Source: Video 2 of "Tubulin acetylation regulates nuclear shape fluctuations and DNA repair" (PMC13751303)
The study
The authors damage DNA in cultured human cells, mainly non-transformed RPE-1 retinal epithelial cells, and ask whether cytoplasmic microtubules and acetylation of their α-tubulin affect the nucleus and the handling of DNA double-strand breaks.

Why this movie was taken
It compares break sites under four conditions. RPE-1 cells express 53BP1–RFP (grey), which marks double-strand breaks as bright foci; all received cisplatin (2 µM, 24 h) before imaging. Panels: i) control siRNA, top left; ii) siRNA against αTAT1, the enzyme that acetylates α-tubulin, top right; iii) siRNA against KIF5B, a kinesin-1 motor protein, bottom left; iv) nocodazole, which depolymerizes microtubules, bottom right. Each panel shows one nucleus. Live spinning-disk confocal z-stacks, one every 30 s for 10 min (21 frames). No clock is printed. The scale bar has no printed value; the related figure gives 10 µm for its main images, but it is unsure that this applies here. Whether the frames were registered to remove whole-nucleus movement is not stated.

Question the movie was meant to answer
How do 53BP1 foci behave over 10 min in each condition, and do the conditions differ?

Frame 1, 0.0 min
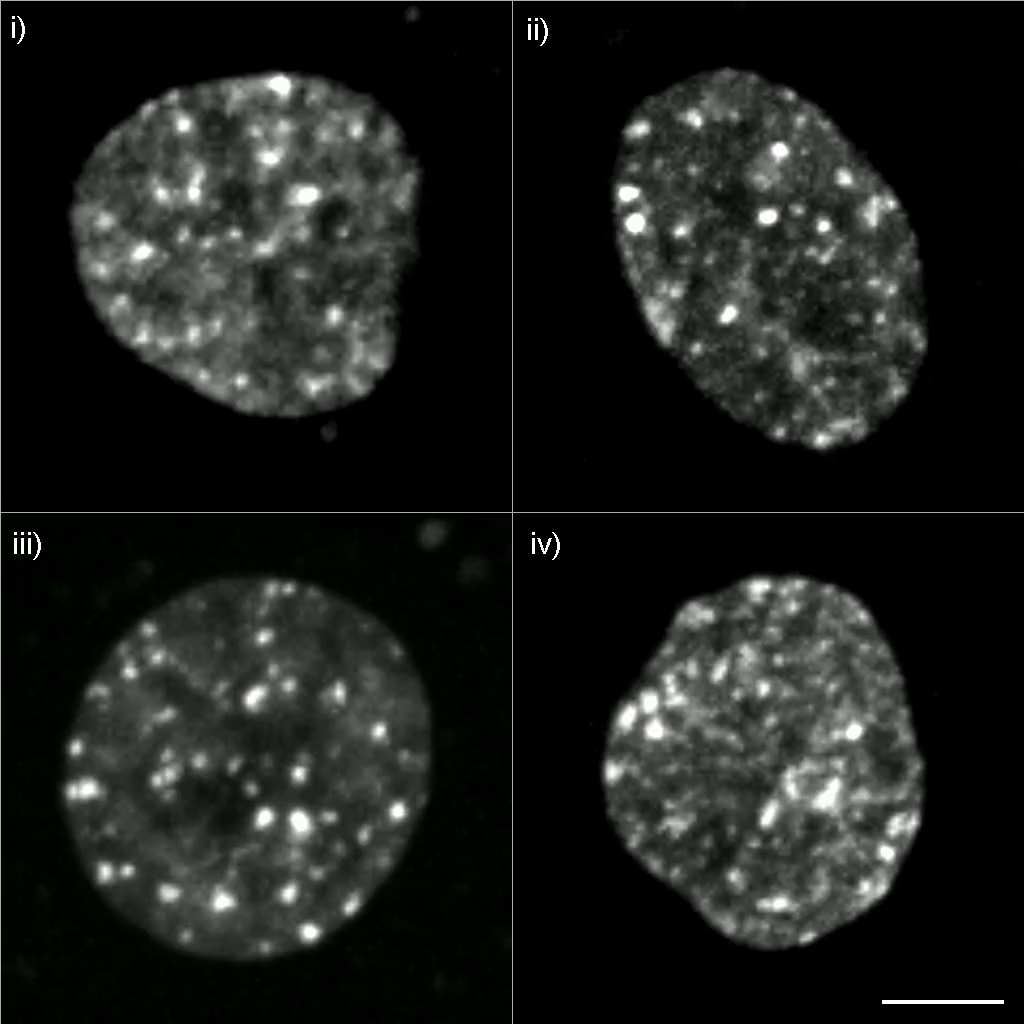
Each panel holds one RPE-1 nucleus whose cisplatin-damaged chromatin has gathered 53BP1–RFP. Cisplatin crosslinks DNA, and breaks arise largely when replication or repair meets those crosslinks. In other work, ATM signalling and RNF168-dependent histone ubiquitination then recruit 53BP1, which restrains end resection and favours end joining. The chromatin carrying these foci is tethered to the lamina, and LINC complexes couple the lamina to cytoplasmic microtubules and motors, so forces outside the nucleus could shift or deform break sites within it. The experiment weakens that link at three points: tubulin acetylation (αTAT1), kinesin-1 (KIF5B) and the polymer itself (nocodazole). If microtubules drive focus motion, foci should roam less in those nuclei than in the control.

All four nuclei already carry many foci, in the interior and near the rim, so the damage response is established. The control nucleus is flattened along one side, with foci over substantial diffuse 53BP1; its dark voids are probably nucleoli. The αTAT1-depleted nucleus is a smooth oval and the KIF5B-depleted one nearly round, with compact foci. The nocodazole-treated nucleus has an uneven outline and patchy, partly clustered 53BP1, so lost microtubules need not mean a smooth nucleus. One still frame cannot show mobility, and single nuclei may differ by chance.

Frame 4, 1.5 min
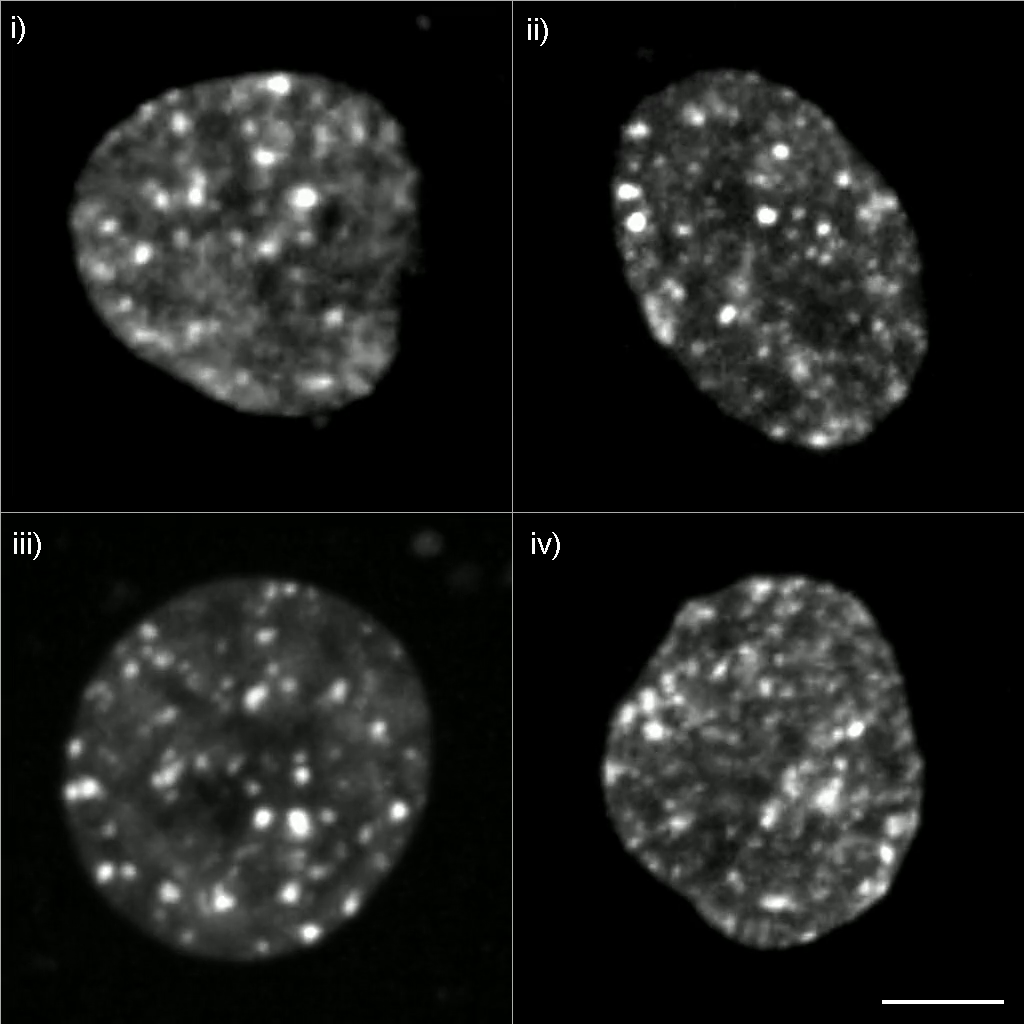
Break sites jiggle within small territories rather than travel, as expected for damaged chromatin held in the polymer network and partly anchored to the lamina. In all four nuclei, most bright 53BP1 foci remain identifiable and move less than their own width, while the outlines barely change. The control's foci already move more: a typical tracked focus shifts by about a quarter of a focus width over these 90 s, against roughly a seventh in the αTAT1-depleted nucleus and a tenth in the other two.

The control's foci also change most in form: the elongated focus beside the probable nucleolus rounds up, a nearby streak condenses into a spot, and several spots near the rim soften. Local chromatin deformation could do this, as could 53BP1 exchange or small movements in depth, so these are not clear fusions or repair events. Foci in the αTAT1- and KIF5B-depleted nuclei largely keep their shape and arrangement, which fits weaker forces reaching the chromatin but does not prove it. The nocodazole-treated nucleus keeps its central cluster's layout, with one arm loosening slightly while the whole nucleus dims. Its small residual motion is probably thermal, actin-based or nuclear in origin. The order of mobility holds for these four nuclei only, and part of the control's excess may come from the less compact shape of its foci, which makes their centres fluctuate.

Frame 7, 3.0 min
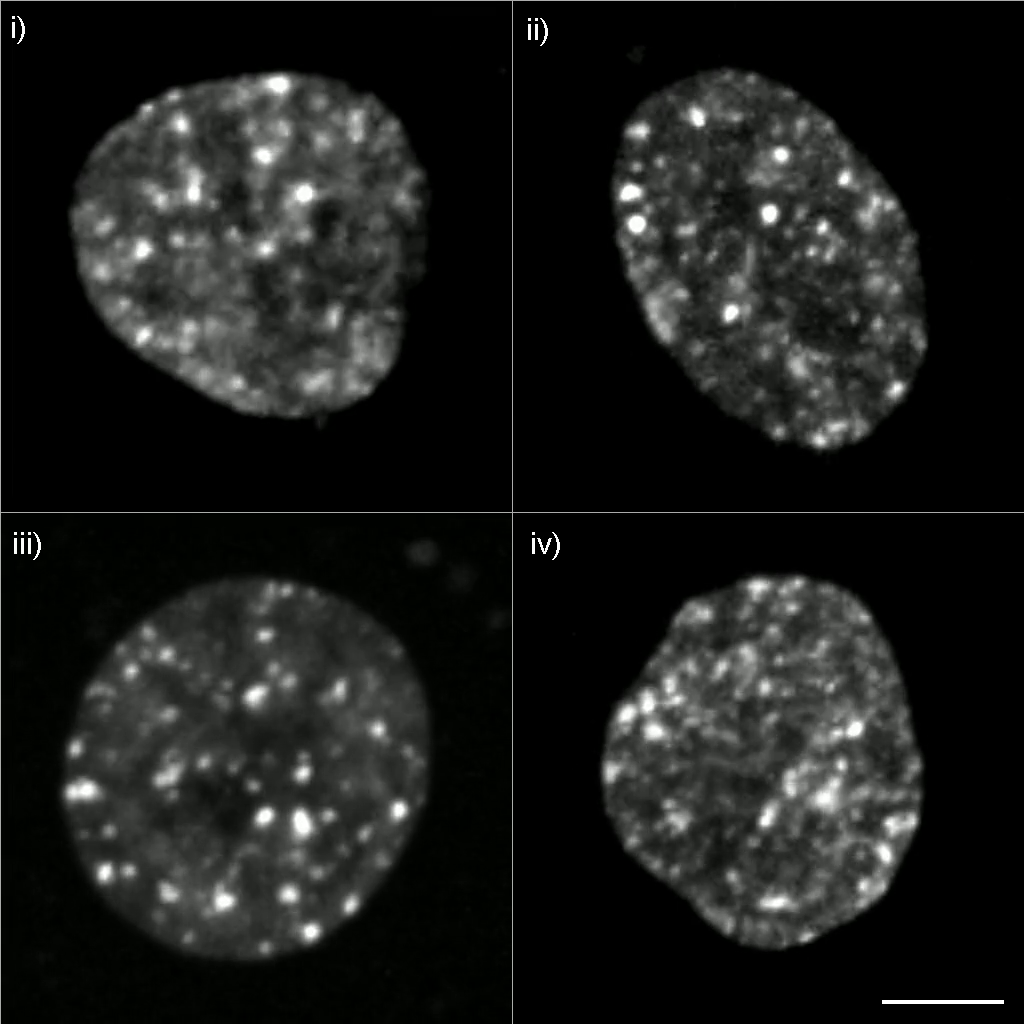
The control nucleus now deforms at its boundary as well as inside. Along the flattened side, a dim fringe of nucleoplasm steps outward between 2.0 and 2.5 min, by more than half a focus width where it advances most, while the opposite rim stays put. A faint line beside it, straight at 1.5 min, is curved at 3.0 min, and is probably a shallow fold or overlapping lobe of the envelope. Such a local change fits an external push or pull passing through the lamina, but cytoskeletal source and tilt in depth cannot be separated here. The control's foci remain within their territories: a streak at the lower rim tightens into a spot over successive frames, another near the base spreads, and the one beside the probable nucleolus shrinks.

The αTAT1- and KIF5B-depleted nuclei keep their outlines and most large foci, with only small shifts and rearrangement among the weaker spots. In the nocodazole-treated nucleus, the central cluster holds its place and the uneven outline is steady. The contrast fits microtubule-dependent deformation, though one nucleus per condition is only suggestive.

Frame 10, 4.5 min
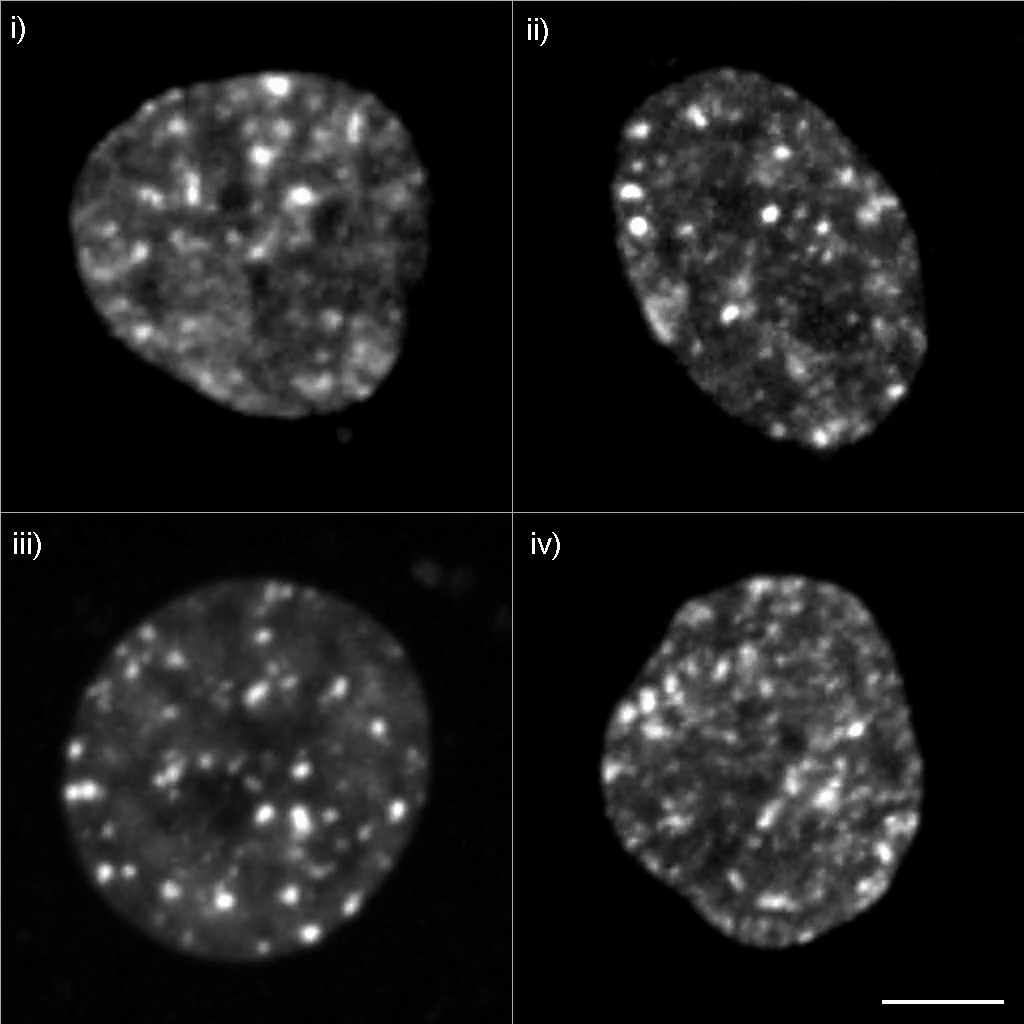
Break sites in the control nucleus are being reshaped in place rather than carried across it, and different sites change in different directions. The bright focus near the rim opposite the flattened side holds until 4.0 min, then dims abruptly and smears. One near the centre draws into an oblique streak, and a patch near the upper rim tightens into a bright bar, while a rod-shaped focus further inside simply keeps its elongated form. Chromatin strained unevenly could do this, though 53BP1 exchange and movement in depth remain alternatives. The faint curved line along the flattened side has gone while the dim fringe stays, so the suspected fold has relaxed or left focus.

The αTAT1-depleted nucleus also reshapes some break sites: a focus near its upper end draws out obliquely by 4.0 min, and separate spots along one rim blend into a patch, although its other major foci and its outline hold. The KIF5B-depleted nucleus barely changes, and an adjacent pair at its rim stays two spots. The nocodazole-treated nucleus keeps its outline and central cluster, with only slight shifts among its weaker foci. Focus displacement over these 90 s is still largest in the control, roughly a fifth of a focus width against a tenth or less in the nocodazole-treated nucleus, so the contrast remains.

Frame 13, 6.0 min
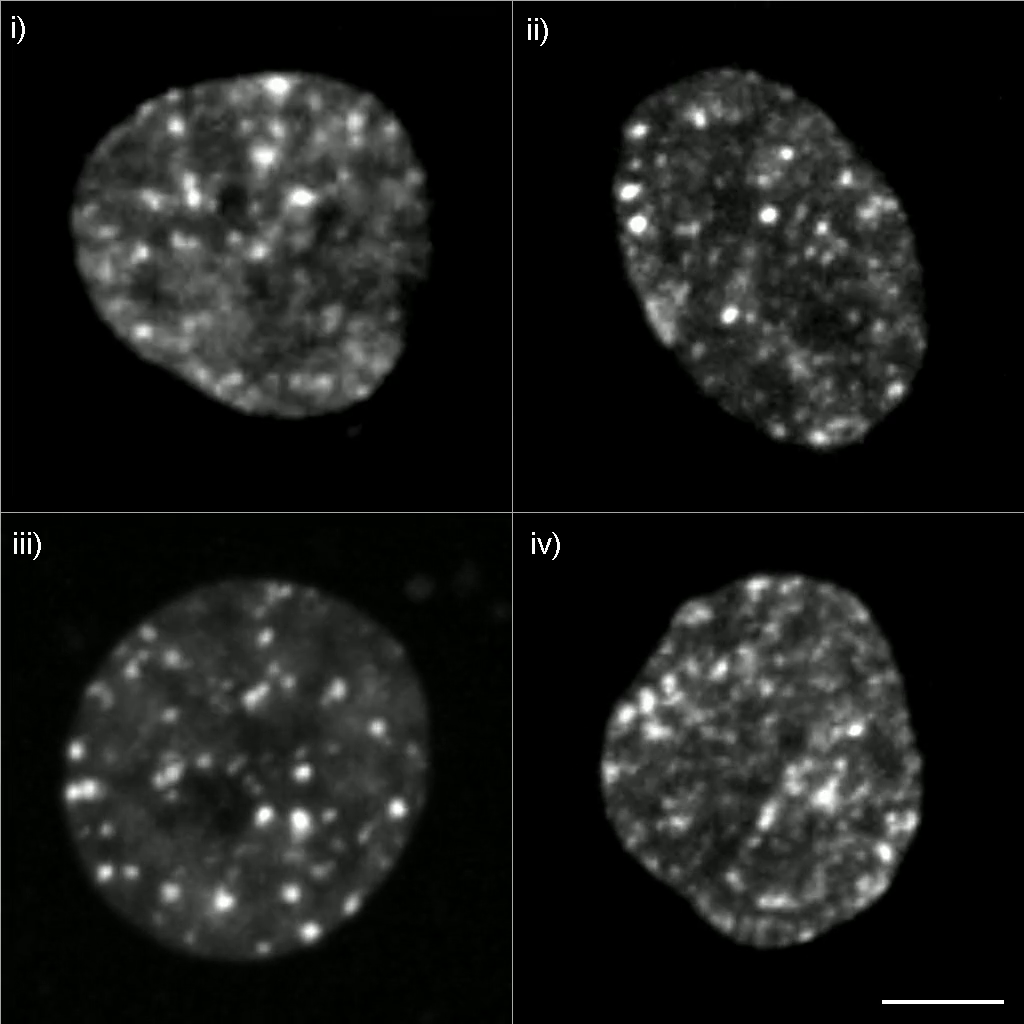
Several of the control nucleus's distorted break sites now recoil in place, so its damaged chromatin behaves more like a tethered, elastic material than one flowing somewhere. The oblique streak near the centre shortens into a spot by 5.5 min, the bar near the upper rim becomes rounder, and the short rod brightens at its lower end and looks two-lobed. The brightest foci barely move. Shape changes that reverse within a minute or two argue against completed repair, which should dissolve a focus, and fit fluctuating strain, though drift in depth could look the same. The dim fringe along the flattened side persists.

The other nuclei are not rigid either. In the αTAT1-depleted nucleus an elongated interior focus rounds up, and 53BP1 at the lower tip spreads into a looser patch. In the KIF5B-depleted nucleus a compact central focus loosens into a short oblique chain. The nocodazole-treated nucleus keeps its cluster and outline. The contrast with the control is thus weaker over this interval than the last note suggested.

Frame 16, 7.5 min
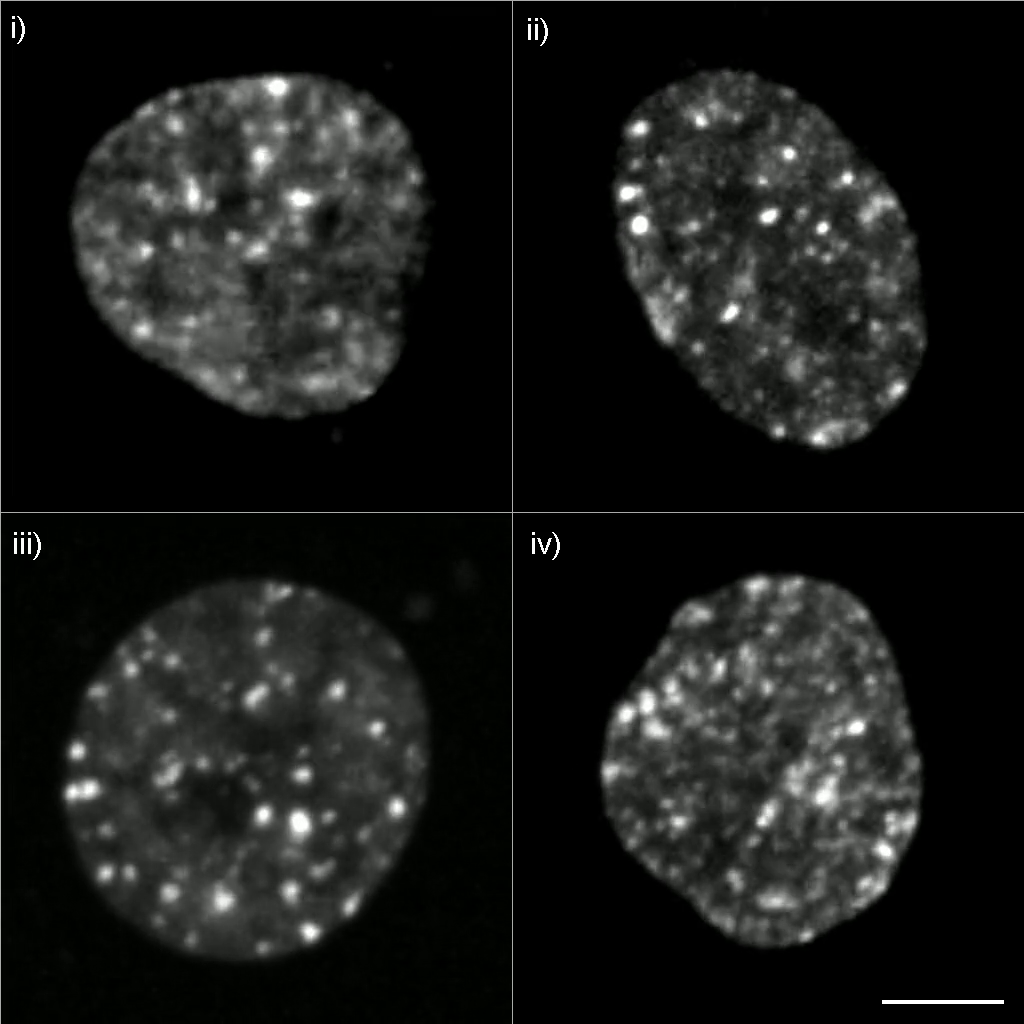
The damaged chromatin keeps flexing around fixed positions, and the larger 53BP1 foci prove more stable than the weaker ones. In the control nucleus, the brightest sites stay put, the two-lobed rod draws into one short rod, and the central focus that had recoiled becomes slightly oblique again. Repeated stretching and rounding supports fluctuating strain over one-way repair. Near its base, separate spots blend into a band by 6.5 min and stay blended, while a weak pair below the probable nucleolus fades. That could be clustering or 53BP1 loss, but shifts in depth would look similar.

In the αTAT1-depleted nucleus, two round interior foci lengthen by 7.5 min, and the loose patch at its lower tip tightens into a streak. Depleting αTAT1 therefore does not abolish focus deformation. The KIF5B-depleted and nocodazole-treated nuclei change least, with tracked foci moving only about a tenth of their width: in the first, the central chain shortens to a rod, and in the second the central cluster and outline hold while a streak near the lower rim thickens.

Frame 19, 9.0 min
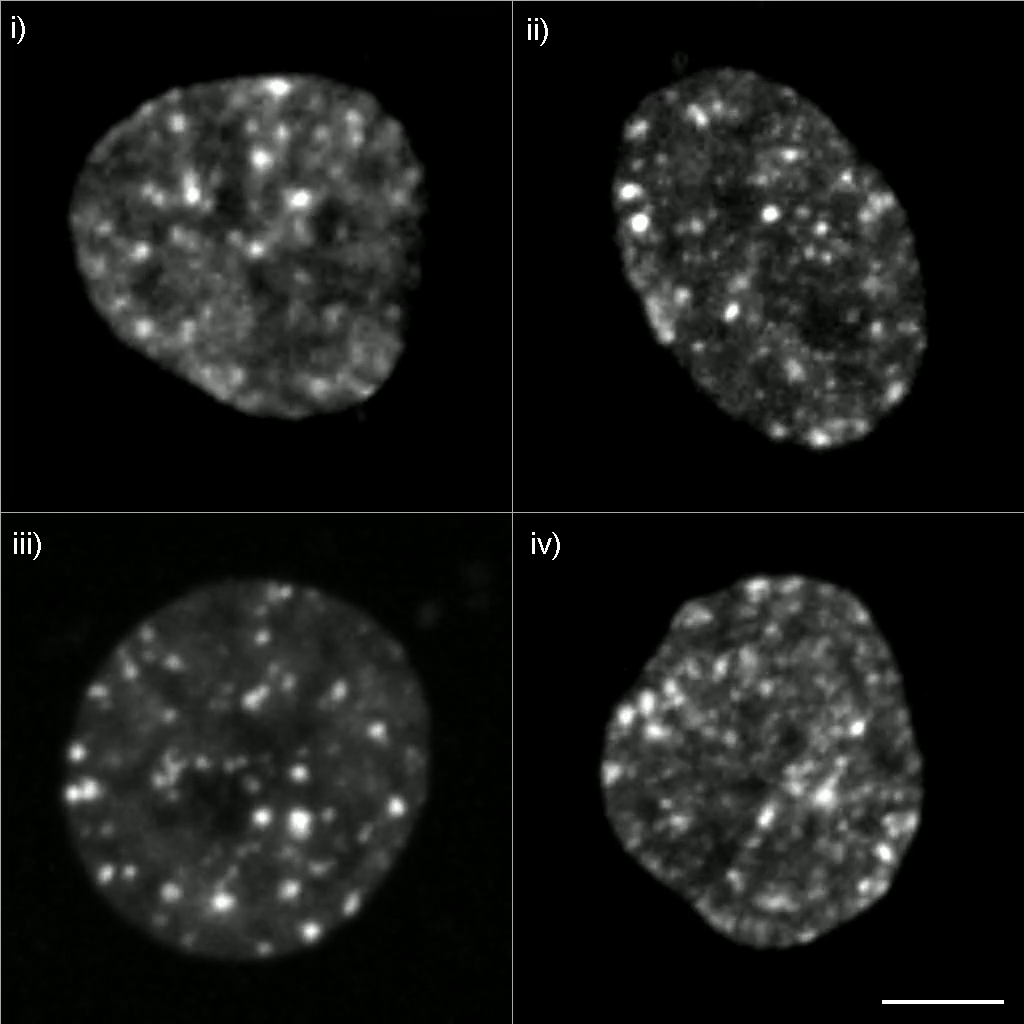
The control's break sites continue to relax and deform within their territories, and changes that had looked lasting now prove partly reversible. The dim fringe along its flattened side draws back from about 8.5 min over part of its length, by more than half a focus width, as a released push would allow, although leaving focus would look the same. Its oblique central focus rounds up again by 8.0 min, and the blended band near the base separates into a distinct spot by 9.0 min, which weakens the idea that those sites had clustered stably. Another spot above that band fades; 53BP1 loss is possible, but so is a shift in depth. The brightest foci stay put.

The αTAT1-depleted nucleus deforms comparably here: one elongated interior focus rounds up, while another smears sideways and a rim focus loses its compact shape. Typical focus displacement is also similar in these two nuclei now, because the control has slowed since the start. The αTAT1-depleted outline holds. In the KIF5B-depleted nucleus, major foci hold while weaker spots shift, and the nocodazole-treated nucleus keeps its cluster and outline. Local chromatin motion thus persists in every condition.

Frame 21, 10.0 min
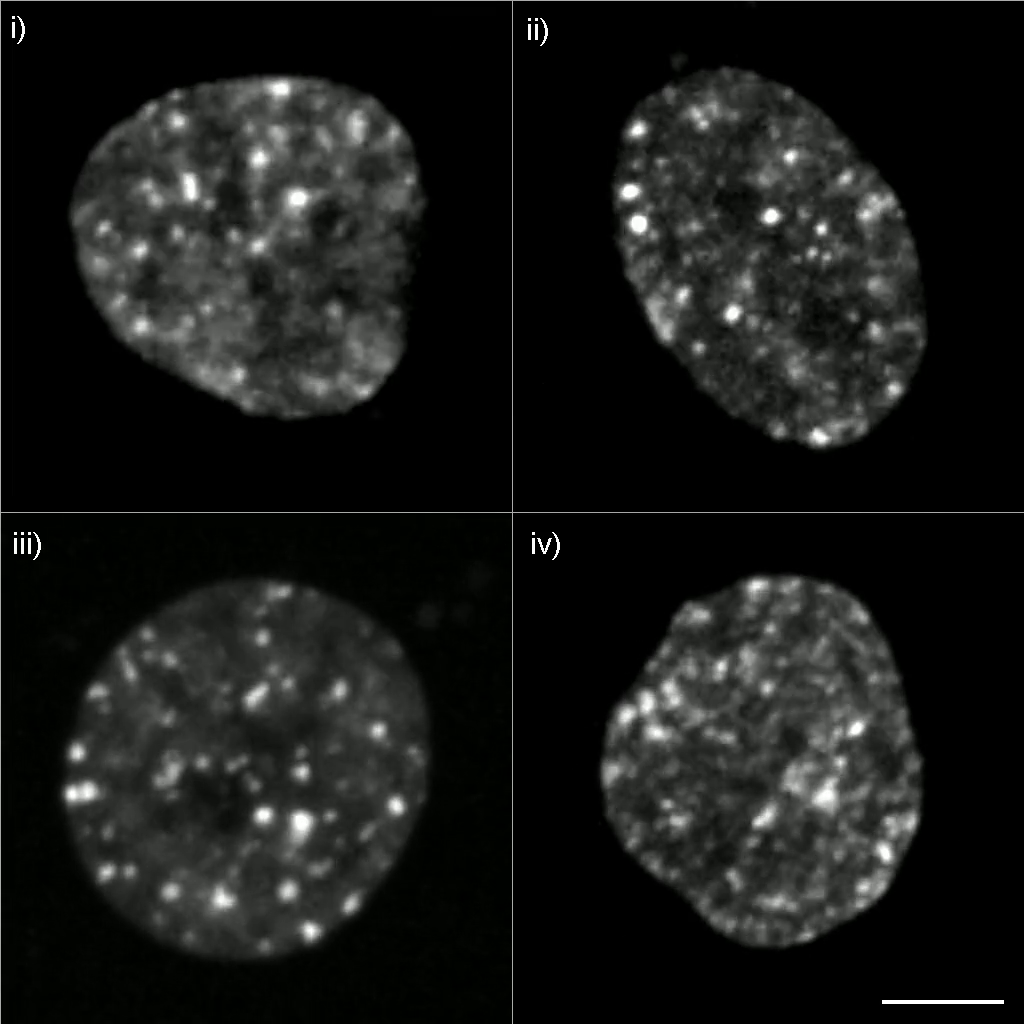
Damaged chromatin ends the movie as it began, deforming and recovering around anchored positions. In the αTAT1-depleted nucleus, the smeared interior focus and the loosened rim focus become compact again, while another focus near its upper end breaks into a loose group. In the control, the fringe on the flattened side remains drawn back where it had retreated, the rod beside a dark void evens out in brightness, and a faint 53BP1 strand links the brightest focus to the central one, perhaps stretched chromatin or overlap in depth.

The KIF5B-depleted nucleus changes little, though one large focus lengthens slightly. The nocodazole-treated nucleus keeps its outline and anchored central cluster, but weaker 53BP1 blurs into fine streaks, so local motion continues after treatment.

Over the whole ten minutes, typical foci end about two-fifths of a focus width from where they began in the control, three-tenths in the αTAT1-depleted nucleus, and only about a sixth to a fifth in the KIF5B-depleted and nocodazole-treated nuclei. The direction fits microtubules and kinesin-1 passing force to chromatin, and in other work nocodazole reduces break mobility in mouse cells (PMC12174318). The αTAT1-depleted nucleus closes much of its gap with the control late on. Four nuclei suggest a difference without establishing it, and show no clear completed repair.

